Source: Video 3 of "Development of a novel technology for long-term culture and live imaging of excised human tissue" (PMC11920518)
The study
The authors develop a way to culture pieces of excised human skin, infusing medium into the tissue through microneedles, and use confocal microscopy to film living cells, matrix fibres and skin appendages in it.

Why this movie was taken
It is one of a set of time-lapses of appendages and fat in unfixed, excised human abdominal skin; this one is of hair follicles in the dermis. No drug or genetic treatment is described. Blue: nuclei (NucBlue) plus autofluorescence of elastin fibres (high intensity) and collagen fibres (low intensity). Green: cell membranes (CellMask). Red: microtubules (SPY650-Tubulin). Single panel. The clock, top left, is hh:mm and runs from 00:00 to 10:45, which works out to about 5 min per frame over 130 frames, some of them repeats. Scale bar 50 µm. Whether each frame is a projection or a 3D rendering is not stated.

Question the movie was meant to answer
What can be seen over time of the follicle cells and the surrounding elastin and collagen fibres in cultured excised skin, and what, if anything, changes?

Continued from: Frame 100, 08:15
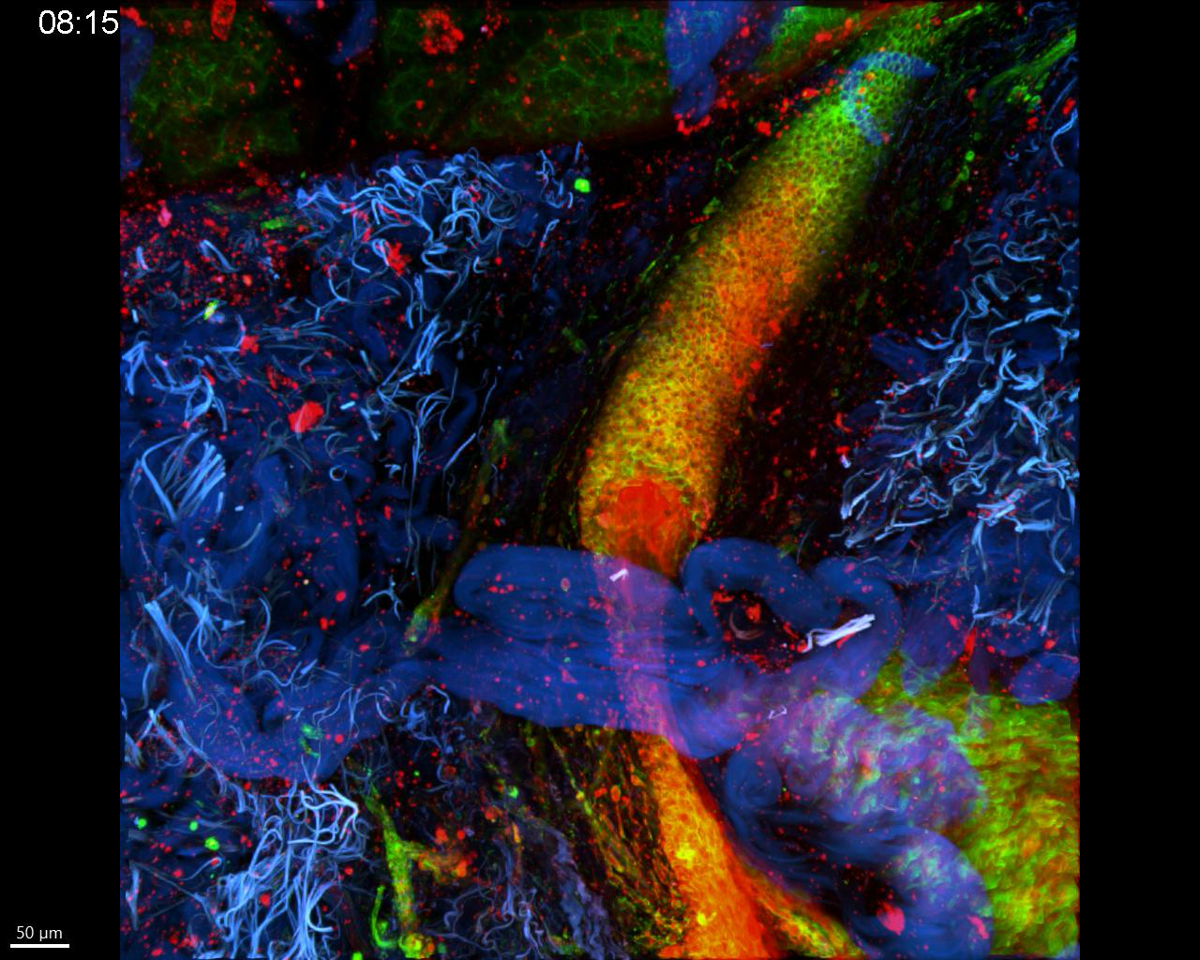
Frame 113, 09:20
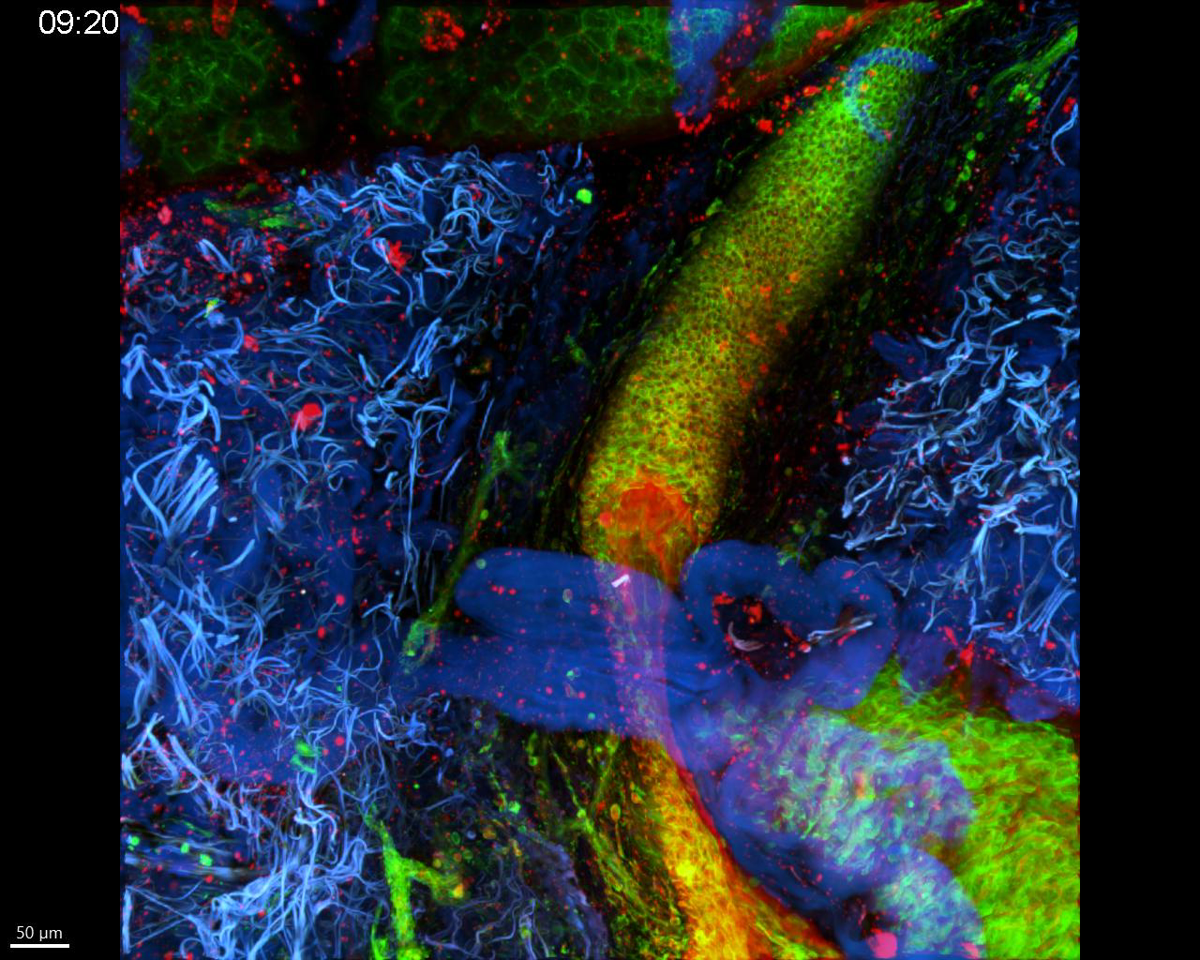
The lower part of the tissue now slides away from the upper part. The lower follicle, a branched strand of CellMask-stained cells and the elastin left of and below the collagen all travel about 15 µm away from the probable sebaceous lobes in 65 min, while the upper shaft and the collagen fold barely move. Swelling, slackening or tilting of the piece could do this; no cell movement drives it. Depth changes as well: the elastin rods beside the collagen loop stay bright to 09:00, then largely vanish by 09:10 and flicker back partly by 09:20, while elastin curls multiply left of the follicle, mostly after 09:00, and the thick lower-left bundle spreads into a finer mesh. Elastin neither assembles nor degrades this selectively in minutes.

The follicular keratinocytes continue swapping signals, as tubulin glow drains from the upper shaft and CellMask resolves a sharp small-cell mosaic. Discrete tubulin-bright cells re-emerge along the right flank as the glow clears, suggesting resident dye-loaded cells. The patch above the collagen persists but contracts slightly; its sharp edge and streaks may mark an inner sheath layer.

Probable sebocytes regain crisp polygonal outlines, so their earlier fading was not membrane loss. Strands of the frayed band brighten and emerge beneath receding collagen without shortening. I see no division.

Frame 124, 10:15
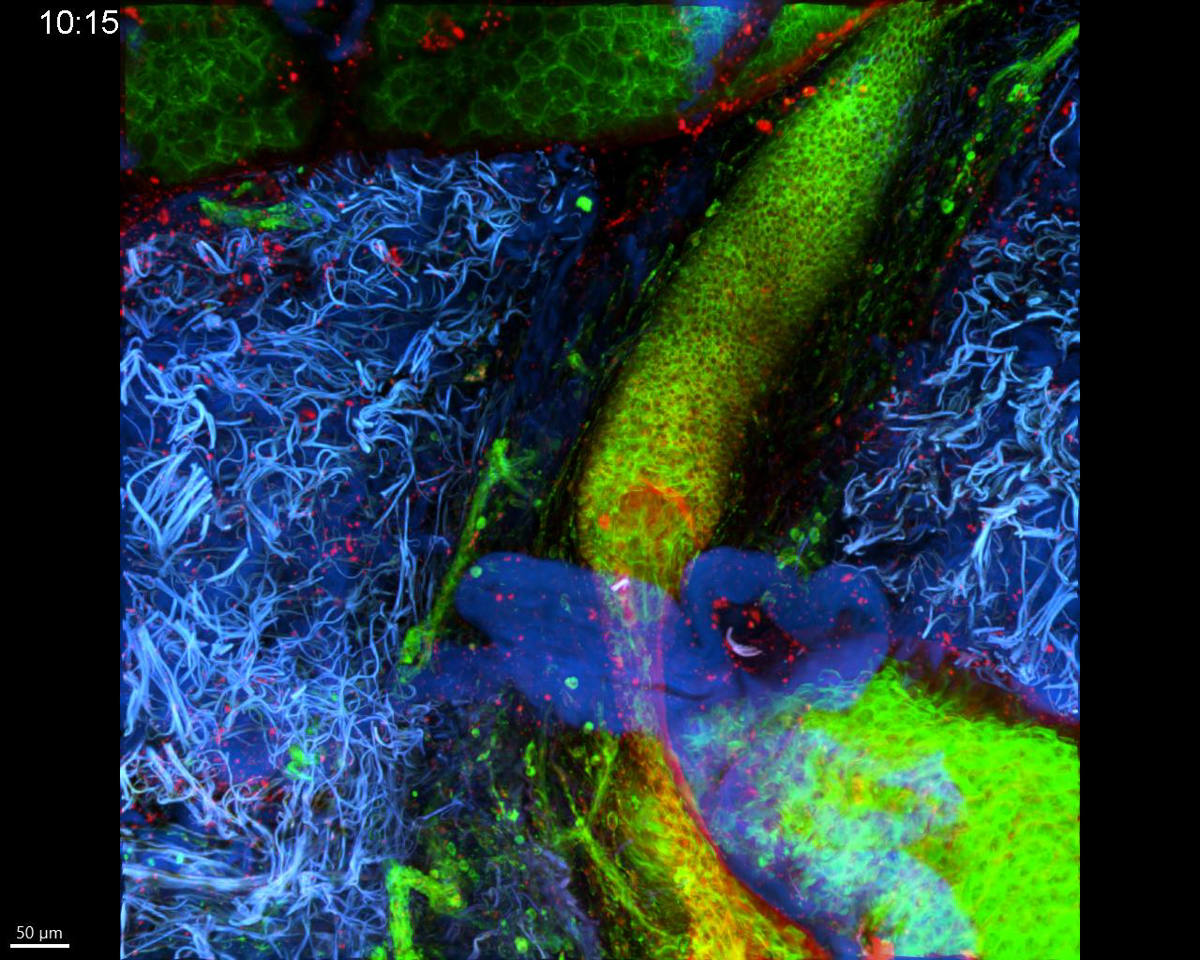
The imaged volume keeps shifting through stable tissue, with a wobble. Large tubulin-dye clumps among the left-hand elastin fade by 09:40, return at 09:45 to 09:55, dim again by 10:05 and partly return by 10:15; a curved fibre-like arc on the upper shaft flickers with them before disappearing. Collagen and elastin brightness dips at the same times while the mid-shaft epithelium does not, so these joint reversals fit shallow layers moving in and out of the imaged depth, rather than cells leaving or matrix degrading. Elastin thickens into a dense mesh by the same process, and the collagen crossing the follicle thins. The lower dermis slides a further 7 µm or so away from the upper shaft, more slowly than before.

Follicular keratinocytes show a cleaner CellMask mosaic as the tubulin-bright flank cells disappear and the patch above the collagen dims, leaving its upper rim as an arc. Diffuse tubulin signal in the shaft settles at about half its peak, still well above its starting level. These losses accompany the shift, so they do not show cell death or microtubule loss. Probable sebocytes stay sharply outlined and intact.

The frayed band now shows a continuous mosaic of rounded outlines with dark centres, some visible through the receding collagen. Cells of this form make it an epithelial structure, perhaps another follicle or gland, whose surface was grazed earlier. I see no division or migration.

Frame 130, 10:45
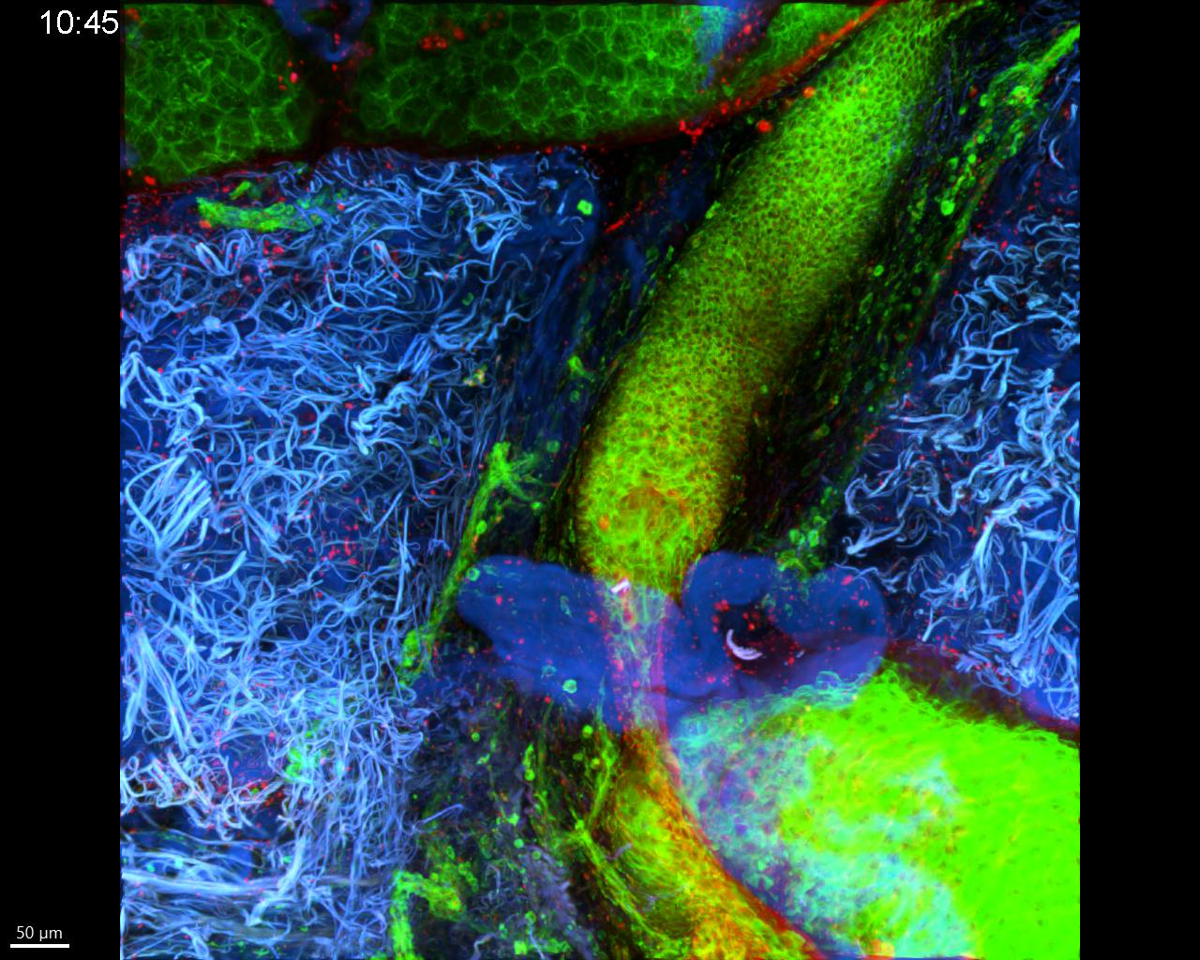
The dermis ends the recording with its architecture intact, still without visible remodelling. Individual elastin curls and the collagen folds nearly hold position while more fibres fill in around them, steadily rather than in a burst, so existing elastin is probably still entering view.

Follicular keratinocytes keep their small-cell mosaic. The tubulin-dye arc above the collagen thins and dims only modestly, though rising CellMask signal nearly hides it, and the shaft's diffuse tubulin signal holds steady at more than twice its starting level. CellMask strengthens in the keratinocytes, in the probable sebocytes and in the lower follicle, where streaked strands emerge. The frayed band also brightens until its outlines wash out; its cell mosaic makes it epithelial, but which appendage it belongs to stays open. Dye delivery alone cannot explain so widespread a rise, because autofluorescent elastin brightens as well; a change in depth or light collection probably contributes. Beside the upper shaft, rounded profiles along a strand become clearer, perhaps perifollicular cells or a vessel.

Over nearly 11 h I see no convincing division, migration or sebocyte bursting, although with no follicular nuclei resolved, division could be missed. Preserved outlines show structural stability but cannot prove viability.

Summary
The hair follicle is a tube of tightly joined keratinocytes anchored in dermis, where collagen bears tension and elastin provides recoil; neighbouring lobes of larger polygonal cells are probably sebaceous. In culture, this architecture persisted for nearly 11 h. Follicle and matrix first settled together, mostly within 45 min, then crept sideways in episodes, notably about 15 µm from 06:15 to 06:50. The piece also stretched: the lower follicle and dermis moved roughly 45 µm further from the sebaceous lobes, fastest between 08:15 and 09:20, as expected for slack tissue relaxing, swelling or tilting. Elastin curls multiplied left of the follicle from about 03:20, forming a dense mesh by 10:45, while some collagen receded. Existing fibres entering and leaving the imaged volume explain this better than synthesis and degradation. Keratinocytes gained tubulin-dye signal from about 05:00, steeply between 06:05 and 06:50. The mid-shaft later lost about half its peak signal but ended above its start, and the lower follicle kept its gain, as CellMask outlines sharpened. The probable sebocytes dimmed, then became crisp again. Depth and dye access probably contributed to both changes. The frayed band beside the follicle proved to be a cell mosaic, so probably epithelium. No convincing division, migration, contraction or sebocyte bursting was visible.

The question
The movie answers partly. It clearly shows that the follicular cell mosaic, collagen folds and individual elastin curls can be followed in cultured skin: compare 00:00, 02:50 and 10:45. What changes is mainly tissue position, visible depth and staining, including the keratinocytes' tubulin-dye rise at 06:50 and its partial decline by 09:20 to 10:45. Elastin gain at 06:50, 09:20 and 10:45 is not evidence of matrix production, because other structures enter or leave together; in human fibroblast culture an elastic network took days to build (PMC4740895). Late brightening includes autofluorescent fibres, so dye delivery alone cannot explain it. Without resolved follicular nuclei, a viability marker, a fixed depth reference or an untreated comparison, the film cannot exclude rare divisions, separate biological remodelling from altered imaging or dye delivery, or prove that the cells were alive.

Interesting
First, the follicular epithelium loads tubulin dye more strongly than the probable sebocytes, then partly loses it. Cell-specific efflux is possible, since the related probe SiR-tubulin is exported by P-glycoprotein (PMC6994698); stress or microtubule change could contribute too. My confidence in these is low because depth also shifts. Full z-stacks with an efflux inhibitor, a viability dye and endpoint tubulin staining would separate them.

Second, about ten angular, tubulin-bright cells with short processes appear among the keratinocytes from about 05:00 and keep their places. They could be Langerhans cells or melanocytes; I am moderately confident of the shape, not the identity. CD207 and melanocyte-marker staining would test this.

Third, a sleeve poor in elastin curls, with fine parallel strands, separates the follicle from the elastin-rich dermis at 10:45. It is probably the connective tissue sheath, a possible mechanical buffer; I am moderately confident of the identity, not the function. Beside the shaft and below the collagen, rounded membrane-bright profiles also become conspicuous by 09:20 to 10:45, perhaps immune, fibroblast or vessel cells; I am confident they become visible, not that they arrived. Stretch tests for the sleeve, and CD45, CD31 and vimentin staining with depth-corrected tracking for the profiles, could check these.

